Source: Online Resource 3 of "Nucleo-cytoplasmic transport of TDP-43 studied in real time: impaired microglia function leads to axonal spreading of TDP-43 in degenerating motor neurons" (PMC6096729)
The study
The authors express fluorescently tagged human wild-type TDP-43, a protein that forms deposits in ALS, in single spinal motor neurons of living zebrafish larvae (3-5 days post-fertilisation). They stress or injure one chosen neuron with a focused 405 nm (UV) laser and follow the neuron, its TDP-43 and the surrounding microglia by confocal microscopy.

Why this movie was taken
It is one of the single-neuron UV experiments in larvae whose microglia have not been depleted. Magenta is mTagBFP in the cytoplasm of mnx1-expressing spinal neurons; green is eGFP-tagged human TDP-43, also driven by mnx1, in the targeted cell; red is membrane mCherry-CAAX in macrophages/microglia (mpeg1:Gal4; UAS). Single merged panel of the spinal cord. A label reads Pre-UV or Post-UV, and the targeted cell is circled in the pre-UV frame. The printed clock runs from 0h00m to 03h52m. Scale bar 10 µm.

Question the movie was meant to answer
After UV is applied to one TDP-43-expressing neuron, what happens to that neuron, and what do nearby microglia do over the following hours?

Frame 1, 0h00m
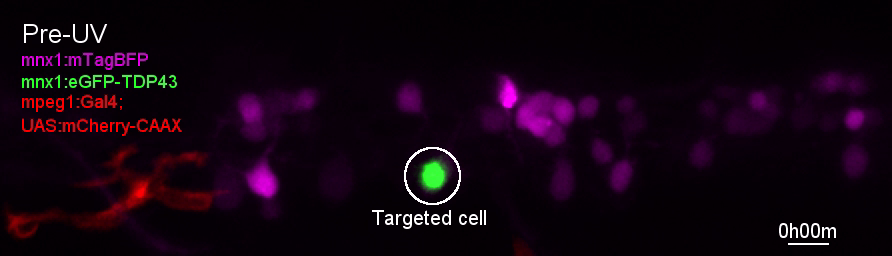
Motor neurons in this larval spinal cord share their tissue with microglia, the resident phagocytes that sample their surroundings with mobile processes and clear dying cells. TDP-43 is an RNA-binding protein that normally shuttles between nucleus and cytoplasm but sits mostly in the nucleus, where it regulates splicing; in ALS it leaves the nucleus and forms cytoplasmic deposits. The experiment will injure one TDP-43-expressing neuron with UV and ask how that neuron fails, where its TDP-43 goes, and whether microglia detect and remove it while its neighbours are spared.

Before UV, the targeted neuron appears intact. Its eGFP-TDP-43 forms one compact, smooth-edged oval roughly 6 µm across, a size that fits a nucleus. Its mTagBFP, weak beside the saturated eGFP, reaches past that oval on the dorsal side as a short cone, probably the cytoplasm tapering toward its neurite. A trace of TDP-43 enters the base of the cone, so a small cytoplasmic pool may already exist; saturation hides internal structure of the nucleus. Surrounding mnx1 neurons have rounded, evenly filled somata, differing in how strongly they express mTagBFP.

One mpeg1-positive cell, probably a microglion, lies about 50 µm from the target by its nearest process. Its small body and several long branches suit a surveying cell, and none of its processes touches the target. A sliver of a second labelled cell shows at the ventral margin, only about 22 µm from the target, so the fully visible cell is not the only phagocyte within reach.

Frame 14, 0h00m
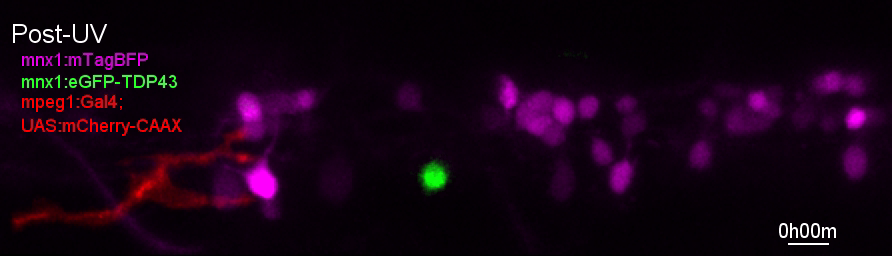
UV has left the neuron's nucleus standing but stripped its cell body of nearly all visible mTagBFP. The eGFP-TDP-43 is dimmer yet still a single compact body in the same place, so the nucleus has probably not burst. The target's mTagBFP, which filled the soma and dorsal cone, is now barely above the surrounding tissue. Bleaching by the 405 nm light is the simplest cause; leakage through a damaged membrane would look the same at this moment. The looser, grainier edge is not good evidence that TDP-43 has entered the cytoplasm, because a weaker signal looks noisier.

Neighbouring mnx1 somata lose mTagBFP in a zone around the target. Distant somata all look about 1.7 times brighter, so the display has been raised, and against that scale the dorsal soma about 20 µm away has lost roughly two-thirds of its signal and others within about 30 µm around half. Stray light bleaching a small radius explains this better than their death: in similar ablations, strong 405 nm light photoconverted neurons within about 20 µm without killing them (PMC4553390).

The microglion has already rearranged. Its target-facing branches now reach roughly 10 µm farther, among the nearest neuronal somata, but stay about 40 µm short of the target. Injured cells are known to release ATP that draws microglial processes, yet ordinary surveying could produce this much movement, and the time spent on UV is not shown. The second labelled cell at the ventral margin, though nearer, is no longer visible.

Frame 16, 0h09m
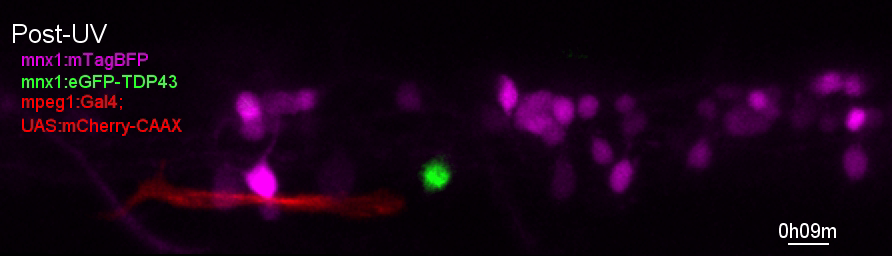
The microglion has committed to the injury, changing from a branched cell into one polarised toward the damaged neuron. Its ventral branch leads, growing about 24 µm in the first five minutes and 12 µm in the next four, while the dorsal branches and rear process mostly hold before shrinking to a stub and a short tail. The cell therefore sends out a process first, then draws its body and remaining membrane in behind it. Such persistent, directed growth makes ordinary surveying unlikely and favours a diffusible cue. In other work, ATP/ADP from damaged cells acts on microglial P2Y12 receptors to bias actin-driven extension; nothing here reports that signal.

The broadened tip is now within about 5–7 µm of the target's eGFP-TDP-43, with no contact visible. It has passed bright mnx1 somata without visibly engulfing them. The target's TDP-43 remains one compact body, so recruitment precedes any visible breakdown of the neuron.

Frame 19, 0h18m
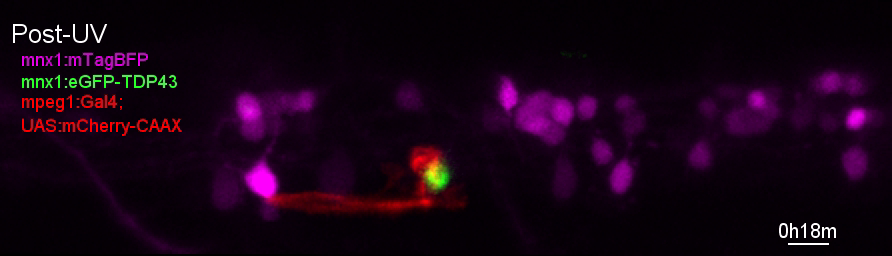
The microglion has reached the injured neuron and is starting to enclose it, moving from chase to probable contact. It first splits its leading end: one thin process grows about 17 µm and runs beneath the target, while a blunt side lobe rises toward it. The overshooting process then stalls and the first lobe thins. By 0h18m a membrane-rich lobe, joined by a narrow stalk to the process below, curls around one side of the eGFP-TDP-43 and overlaps it. This suggests several probes are tried and the one that finds the target is reinforced, perhaps by recognition of exposed phosphatidylserine, which is not reported here.

The rear meanwhile advances about 20 µm in each half of the interval, so the whole cell is relocating.

The target's far side remains uncovered and its TDP-43 is still one compact body, so this looks like an early phagocytic cup rather than completed engulfment; overlap in a merged image cannot prove internalisation. The mnx1 neurons it passed remain intact.

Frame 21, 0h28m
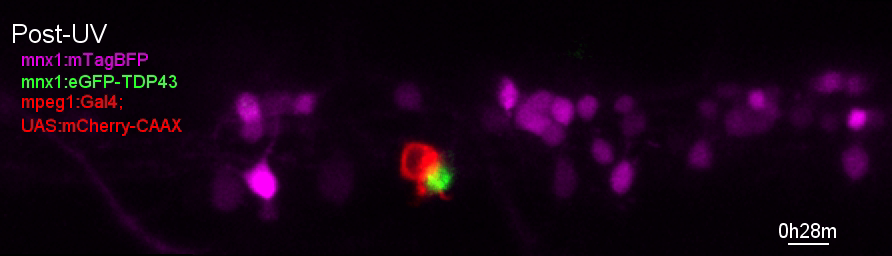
The microglion has finished moving to the injured neuron and is now concentrating its whole mass at the contact. Its rear advances about 17 µm in the first five minutes, then the remaining tail is drawn in, while a faint side branch and the overshooting process also retract. Its outlined area falls to about 120 µm², less than half its extended size. Such rapid shortening probably reflects actomyosin contraction and membrane flow toward the adhering front, and fits spinal microglia elsewhere, which round up to about 129 µm² as they engulf ablated neurons (PMC4553390).

As the tail empties, the lobe beside the target swells into a ring about 9 µm across, with mCherry-CAAX at its rim and a dark centre. The simplest reading is the relocated cell body outlined by its plasma membrane; a large vacuole, or a phagosome holding unlabelled debris, is also possible. It contains no eGFP-TDP-43, so that protein is not inside it. Short processes curl beneath the target, but its far side stays exposed.

The neuron meanwhile changes quietly. A faint TDP-43 haze on its dorsal side roughly doubles in ten minutes, without a matching rise on the ventral side, and lies where the cytoplasmic cone was before UV. Some TDP-43 has probably entered this cytoplasm, or a bleached pool is refilling. Dim mTagBFP is returning to the soma too, most simply by diffusion from the unbleached neurite. The main TDP-43 body stays compact, so engulfment is still incomplete, and neighbouring mnx1 neurons are unchanged.

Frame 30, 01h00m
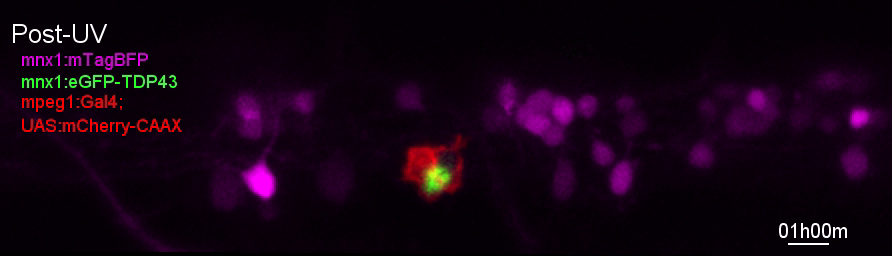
The microglion is now closing its phagocytic cup around the injured neuron, with its membrane reaching the previously exposed far side. The ventral process first lengthens and broadens beneath the target, then sweeps up the far side by 0h41m. A second, dorsal arm appears at about 0h46m, reaches roughly 11 µm by 0h55m, then shortens and bends. By 01h00m the two arms nearly meet. Such broad, successive protrusions fit actin-driven extension of the cup.

The arms enclose more than the eGFP-TDP-43 body, including a dim zone with faint TDP-43. This zone also carries the target's weak mTagBFP, so it is the neuron's dorsal cytoplasm and the soma as a whole is being wrapped. That mTagBFP has kept rising, to roughly four times its level just after UV, while other mnx1 somata slowly fade. Bleached cytoplasm is therefore probably being replenished from the neurite, which argues against a large hole in the membrane. TDP-43 remains one compact, grainy body, so enclosure precedes visible fragmentation; sealing is unproven.

The dark-centred ring loses its hollow look as the cell becomes angular, so it may have been a transient vacuole or a rounded body that has since flattened or shifted focus. Two untouched dorsal mnx1 somata, one near the contact and one about 50 µm away, dim together while ventral ones hold, which fits slow focal drift better than delayed stress.

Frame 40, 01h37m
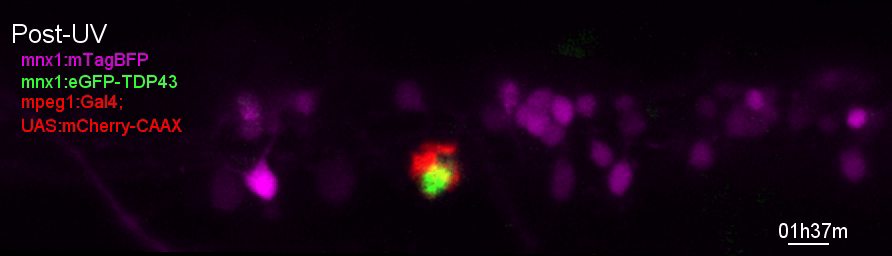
The microglion is still reworking its cup rather than sealing it in one step. The dorsal arm shortens by 01h09m while the far-side arm splays away from the neuron as a forked process, reopening the gap. Both then rebuild: by 01h27m the far-side arm is a thick, membrane-rich crescent and the dorsal arm again bends toward it. By 01h37m the arms have shortened and the cell has rounded from about 15 to 12 µm across, with the dim pocket between them smaller. Such repeated opening and closing suggests actin-driven probing of a large target; zebrafish brain microglia abandon about 40% of the cups they form around dying neurons (PMC9674339).

The final compaction is less certain. Dorsal mnx1 somata brighten together at 01h09m, as if focus was restored, then dim together again from 01h32m while ventral ones hold, so part of the arms may have left the plane.

TDP-43 remains one compact, grainy body, so there is no visible fragmentation or digestion yet. Its sudden brightening at 01h32m comes with speckle elsewhere in that channel, so detection or display changed; the haze brightens in the same step and cannot be read as new redistribution. The target's mTagBFP has levelled off and does not fall, so the wrapped soma keeps its soluble contents. The thinner ventral membrane rim leaves sealing unproven.

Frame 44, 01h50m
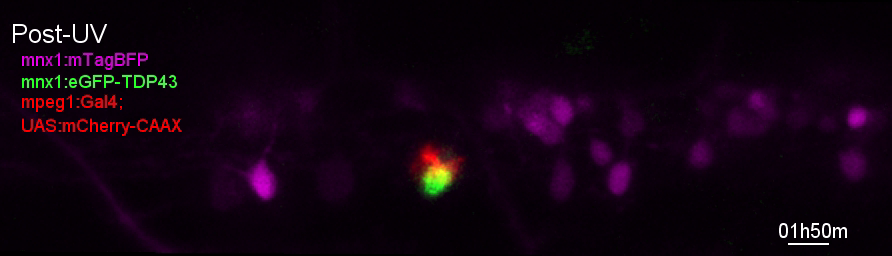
The microglion keeps hold of the injured neuron, but whether it truly loosens its cup is uncertain, because the imaging plane is drifting. Dorsal mnx1 somata, including one about 50 µm from the contact, lose more than half their mTagBFP between 01h37m and 01h50m while ventral somata hold steady, and the microglion's visible membrane shrinks by about a third over the same minutes.

Within that limit, its outline still changes. At 01h41m the dorsal arm arches over the dim pocket and almost joins the thinning far-side rim. By 01h46m a rounded dorsal mass is all that remains of the arch, and by 01h50m this mass is smaller, with a short spike projecting on the far side and the pocket apparently open between them. Arms may be cycling through actin-driven extension and retraction, or parts of a standing cup may be slipping out of the plane. Membrane signal again covers much of the dorsal part of the eGFP-TDP-43 body at 01h50m while the ventral rim fades, which could be either movement or depth.

The neuron itself looks unchanged. TDP-43 remains one compact body of similar size, its faint haze persists in the dorsal cytoplasm and the soma retains its mTagBFP, giving no sign of fragmentation, lysis or digestion almost two hours after injury.

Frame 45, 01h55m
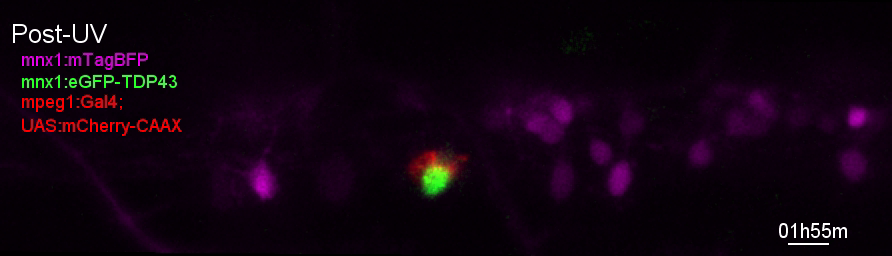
The microglion is still attached to the injured neuron, and its apparent retreat is probably mostly the imaging plane drifting off its membrane. Its mCherry-CAAX no longer overlaps much of the dorsal half of the eGFP-TDP-43 body, and the dorsal mass has thinned into a low, dimmer cap with the short far-side spike persisting. In the same five minutes the dorsal mnx1 somata, near and far, lose another fifth to a third of their already weak signal, and the bright soma on the microglion's other side dims without losing its shape. Neither withdrawal nor spreading over the nucleus can be concluded from this step.

The TDP-43 body is again evenly bright, single and of similar size, so whatever overlapped it caused no visible breakup or loss. The faint TDP-43 haze still lies in the pocket between cap and spike, in the neuron's dorsal cytoplasm. The persisting cap and spike on both sides of this cytoplasm show that contact continues, but not whether the soma is sealed inside.

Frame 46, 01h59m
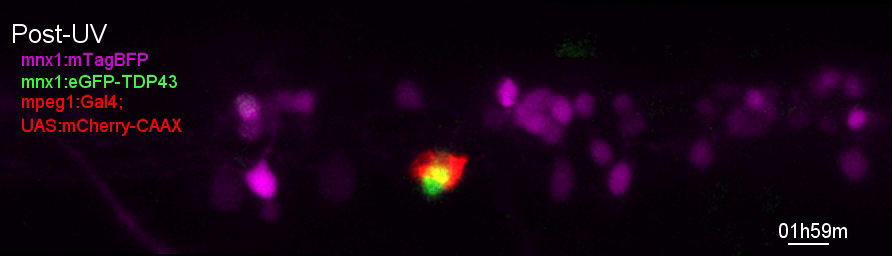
The microglion still holds the injured neuron broadly, and much of its membrane had been hidden by focal drift. Dorsal mnx1 somata, including ones far from the contact, reappear or brighten together at 01h59m while ventral ones do not change, as expected if the imaging plane was restored. How much the microglion itself changed in these four minutes is therefore uncertain.

Its mCherry-CAAX now overlaps roughly the dorsal three-quarters of the eGFP-TDP-43 body, and a thick wedge of membrane runs down the far side. The wedge's tip lies where the short spike ended, so the spike was probably the visible part of this arm. Membrane signal also spans the pocket, though more weakly. This fits a cup draped over the soma, possibly with some new extension.

The ventral end of the TDP-43 body remains uncovered, so engulfment looks incomplete. The body is still single and of similar size; overlap alone does not show that TDP-43 is inside the microglion.

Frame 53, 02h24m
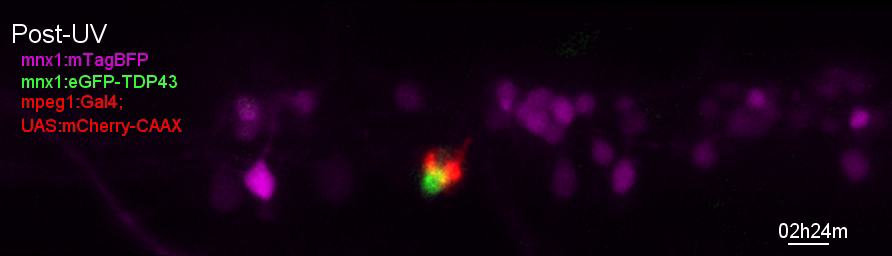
The microglion keeps rebuilding its grip and ends with a smaller, narrower hold on the injured neuron. A gap opens in the near-side arm at 02h04m. At 02h10m mCherry-CAAX is confined to a far-side patch for a single frame, and by 02h14m both arms are back around the dim pocket. The dorsal mnx1 somata dim only modestly at 02h10m, so drift of the whole plane does not explain the loss, but a cell that withdrew most of its cup and rebuilt it within nine minutes, or one that briefly moved in depth, would look the same. The lasting change is the narrowing: membrane spans about 11 µm at 02h14m and 10 µm at 02h24m instead of 14 µm, consistent with contraction or redistribution.

At 02h24m the microglion also sends a thin process about 6 µm dorsally, away from the target. It may be resuming surveillance while still attached, but one process does not show departure.

When membrane cover thins, the TDP-43 body reappears whole, with its haze still in the dorsal cytoplasm and mTagBFP still in the soma. The neuron's TDP-43 thus remains compact and its ventral end uncovered, with no evidence of digestion or completed engulfment.

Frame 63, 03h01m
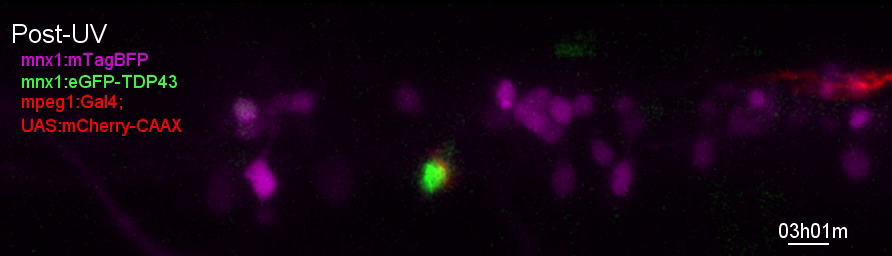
The microglion disappears from the injured neuron without visibly taking the eGFP-TDP-43 body with it. It draws in the dorsal process by 02h37m, so that process was not the start of a departure, and rounds into a smooth, membrane-rich body by 02h42m. At 02h47m–02h51m its mCherry-CAAX forms a closed shell about 9 µm across around a darker interior that overlaps the far side of the nucleus. This could be the rounded cell body or a vacuole; because dorsal mnx1 somata brighten together at 02h47m, a reset focal plane may simply reveal its interior. By 03h01m only a faint trace remains.

That final loss is better supported, since those somata stay clear through it and another mpeg1 cell is bright, making focal drift or mCherry bleaching unlikely. The microglion may have slipped away in depth, since no sideways exit is seen, or it may have died; neither is proven. In earlier ablations, spinal microglia ended phagocytosis after about 2.5 h by becoming branched again (PMC4553390), which is not seen here.

The neuron's TDP-43 stays one compact body of similar size and its soma keeps the same mTagBFP, so neither was carried off. The TDP-43 brightening at 02h47m comes with background speckle, so is not evidence of more protein.

A second mpeg1 cell, visible from 02h42m while the first was still attached, extends along the dorsal cord but remains about 80 µm away, so its recruitment to this injury is uncertain.

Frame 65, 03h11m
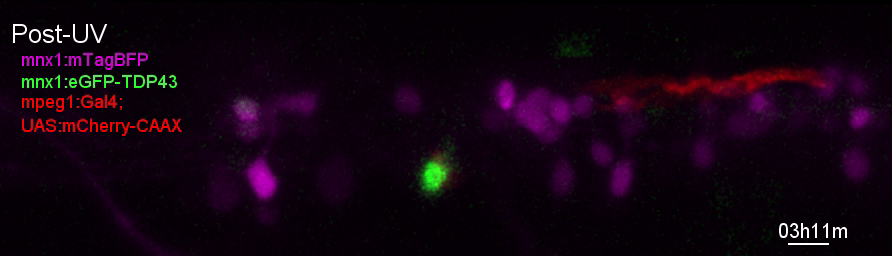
A second mpeg1 cell is now migrating along the dorsal spinal cord toward the injured neuron's region, moving as a whole rather than just extending a process. Its front advances about 25 µm in the first five minutes and 18 µm in the next. Its rear then comes into view as a tapered tail, leaving a cell almost 60 µm long. The mnx1 somata it passes stay intact, so it is not removing them.

The front broadens and forks about 40 µm from the target, half its earlier distance. This makes recruitment more plausible, perhaps by signals from the neuron or the first phagocyte. However, the cell keeps to the dorsal cord without turning ventrally, so patrolling along the tissue is equally possible.

Beside the target, a faint mCherry-CAAX trace persists, probably remnant membrane or an out-of-focus part of the first microglion. The eGFP-TDP-43 body and its dorsal haze remain, so the neuron has still not been cleared ten minutes later.

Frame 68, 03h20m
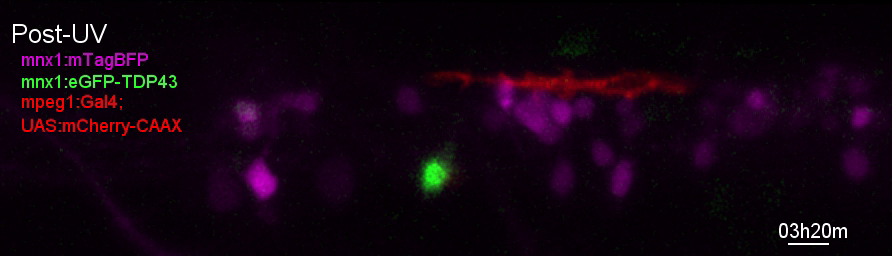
The second mpeg1 cell keeps migrating as a whole and has drawn level with the injured neuron without turning toward it. Its front and rear advance almost together, 18–19 µm in the first five minutes; then the front gains about 21 µm and the rear about 15 µm, stretching the cell to roughly 65 µm. This speed, about 4 µm/min, and its straight path fit a phagocyte gliding along a dorsal track, perhaps the cord's surface or axon bundles, with actin-driven extension in front and contraction behind.

A short ventral fork near the front at 03h15m is gone by 03h20m, so it was probably a brief probe. The thin leading tip now lies directly dorsal to the target, about 20 µm from the eGFP-TDP-43 body. With no bend at this closest point of its path, patrolling gains support, though a later turn remains possible.

The TDP-43 body, its haze and the mCherry-CAAX trace persist, and the mnx1 somata it passes stay intact.

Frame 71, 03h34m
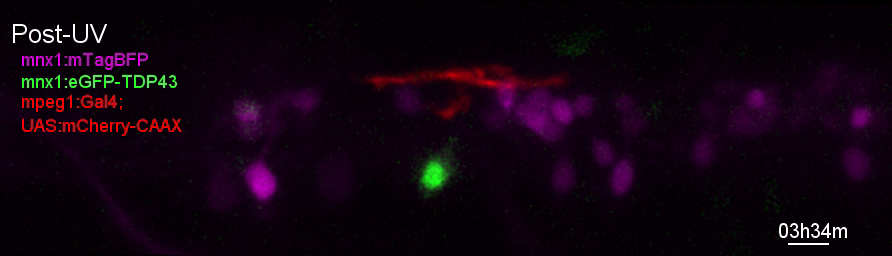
The second mpeg1 cell stops migrating and probes the tissue above the injured neuron. Its front slows to about 8 and then 10 µm per frame while its rear draws in about 19 and then 12 µm, shortening the cell from roughly 65 to 50 µm. Both ends then hold still from 03h29m to 03h34m.

As it halts, a small patch of mCherry-CAAX appears on its ventral side at 03h29m. By 03h34m this has become a curved process about 9 µm below the cell's axis, with its tip directly dorsal to the target, about 11 µm from the eGFP-TDP-43 body and only about 4 µm from the faint TDP-43 haze that marks the neuron's dorsal cytoplasm. Halting before branching suggests local sampling, perhaps of a cue from the neuron, but one process cannot separate recruitment from patrol: in uninjured cords about 30% of microglia already patrol up and down (PMC4553390).

The first microglion's last mCherry-CAAX trace beside the target fades below detection by 03h34m, so little labelled membrane is left there to attract the newcomer.

The second cell's membrane briefly overlaps a neighbouring mnx1 soma at 03h24m, yet that soma remains. The target's TDP-43 body and haze persist, with no contact visible.

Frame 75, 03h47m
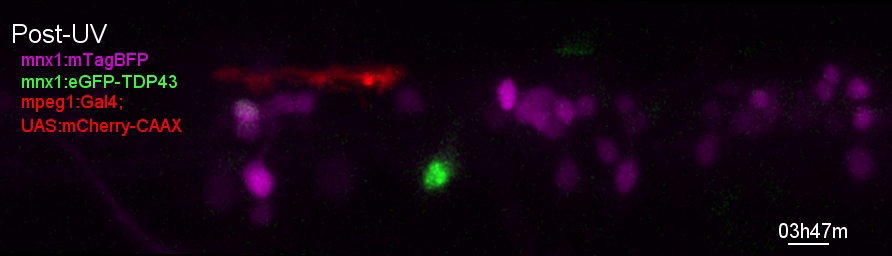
The second mpeg1 cell samples the tissue above the injured neuron, then leaves in the direction it was already travelling, so a pause during patrol fits better than recruitment. Its rear shortens first, by about 10 µm, while the front advances only about 4 µm. The front then surges roughly 22 µm, and by 03h47m the whole 48 µm cell has passed the target. Microglia passing an ablation site over several hours have been seen before in this tissue (PMC4553390).

The ventral process stays at nearly the same place as the body glides past, becoming a trailing hook at the rear by 03h43m before it largely withdraws. It was probably adhering locally, then released and pulled in by actomyosin contraction. Its tip never visibly reaches the target, stopping about 4 µm short of the TDP-43 haze in the neuron's dorsal cytoplasm. The cell may have detected no strong engulfment cue there, though contact with unlabelled parts of the neuron cannot be excluded.

The target's TDP-43 remains one compact, grainy body with dorsal haze, uncleared. The mnx1 somata along the cell's path also remain intact.

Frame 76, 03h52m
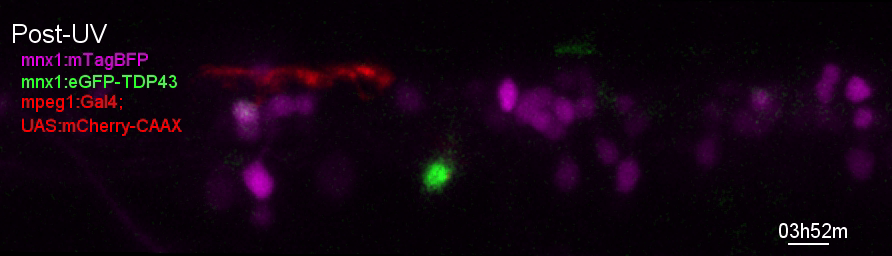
The second mpeg1 cell almost stops just beyond the injured neuron: both ends move only about 3 µm in five minutes, keeping it near 48 µm long, after its front's previous surge. Its membrane becomes more uneven, with short ventral projections near the mnx1 somata and at the rear. This alternation of gliding and pausing to probe fits patrol; nothing turns back toward the target, now about 25 µm away. A very faint mCherry-CAAX patch reappears on the target's dorsal side, well short of this cell, so a fragment or out-of-plane part of the first microglion may still be there.

The neuron ends with its eGFP-TDP-43 in one compact body and a fainter haze along the dorsal cytoplasm. Its soma still holds mTagBFP at about the level regained in the second hour, although other somata have faded. A freely soluble marker should escape from a lysed cell, so the membrane is probably intact nearly four hours after UV. That does not prove health: a dying or dead neuron can keep its membrane for a time, and its neurites are not resolved.

One microglion has thus been rapidly recruited, wrapped the soma and disappeared from view without visibly clearing it. Neighbouring somata show no engulfment.

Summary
Microglia survey the spinal cord and respond to injured cells, probably through diffusible cues such as ATP. At 0h00m the targeted motor neuron held eGFP-TDP-43 in one compact, nucleus-sized body and mTagBFP in its soma and a dorsal cone of cytoplasm, with a branched microglion about 50 µm away. UV removed nearly all visible mTagBFP from the target and part of it from somata within about 30 µm, most simply by bleaching. The microglion polarised toward the neuron by 0h09m, probably made contact by 0h18m and had moved its whole mass there by 0h28m. Its arms nearly encircled nucleus and dorsal cytoplasm by 01h00m. From 01h09m to 02h24m the cup was repeatedly reshaped, although focal drift produced much of the apparent loosening between 01h32m and 01h55m. The microglion rounded by 02h42m and had almost vanished by 03h01m. A second mpeg1 cell then glided along the dorsal cord, paused above the target around 03h29m–03h34m and moved past. Throughout, TDP-43 stayed one compact body. A faint haze in the dorsal cytoplasm strengthened over the first half hour, while mTagBFP returned to the soma over about an hour and stayed. Neighbouring mnx1 somata showed no engulfment.

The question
Partly answered. The microglial response is clear: one microglion selectively approached the injured neuron (0h09m–0h28m), wrapped it (0h18m–01h00m), held it for about two more hours, then disappeared from view (02h42m–03h01m). A second passed without visible contact (03h11m–03h52m). Completed engulfment is not shown, because overlap in a merged image cannot prove internalisation and the TDP-43 body remained at 03h52m. By contrast, in the study's Online Resource 2 the TDP-43 body vanishes at about 2 h while the phagocyte stays. The neuron did not visibly lyse or fragment: its soma regained and kept soluble mTagBFP, which favours an intact membrane. Some TDP-43 probably entered the cytoplasm early, though refilling of a bleached pool is possible, and later changes of display prevent measuring it. The massive spread and break-up of TDP-43 seen in Online Resource 4 did not occur. Stress without death, slow death and partial removal remain possible; in this preparation lower 405 nm doses can stress a neuron without killing it (PMC4553390). Without an unirradiated control, UV causation is strongly suggested by timing.

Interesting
First, the target's mTagBFP came back while other somata faded, reaching a plateau by about 01h15m under the microglion's cup. Diffusion from unbleached neurite is the likely source, implying that soma and neurite were still connected. I am confident of the recovery, less so of its source, since reversible bleaching is also possible. Bleaching the soma again, with a dye that enters only leaky cells, would test both.

Second, the microglion repeatedly reshaped its cup without visibly sealing it. Zebrafish brain microglia abort about 40% of cups around dying neurons (PMC9674339), but a wrap of over two hours suggests the soma was too large, anchored or still alive, or that only pieces were taken. I am fairly confident of the early remodelling, less so of failed engulfment. Fast volumetric imaging with phosphatidylserine and phagosome-acidification reporters would test this.

Third, the first microglion rounded up and nearly vanished while another mpeg1 cell stayed bright, and the second probed to within about 4 µm of the neuron's TDP-43 haze yet left. The first may have left in depth or died; the second may simply have been patrolling, as about 30% of spinal microglia do without injury (PMC4553390). This is tentative, from one cell each. Deeper stacks, photoconversion, a caspase reporter and an ATP sensor would separate loss of the cue from loss of the responder.

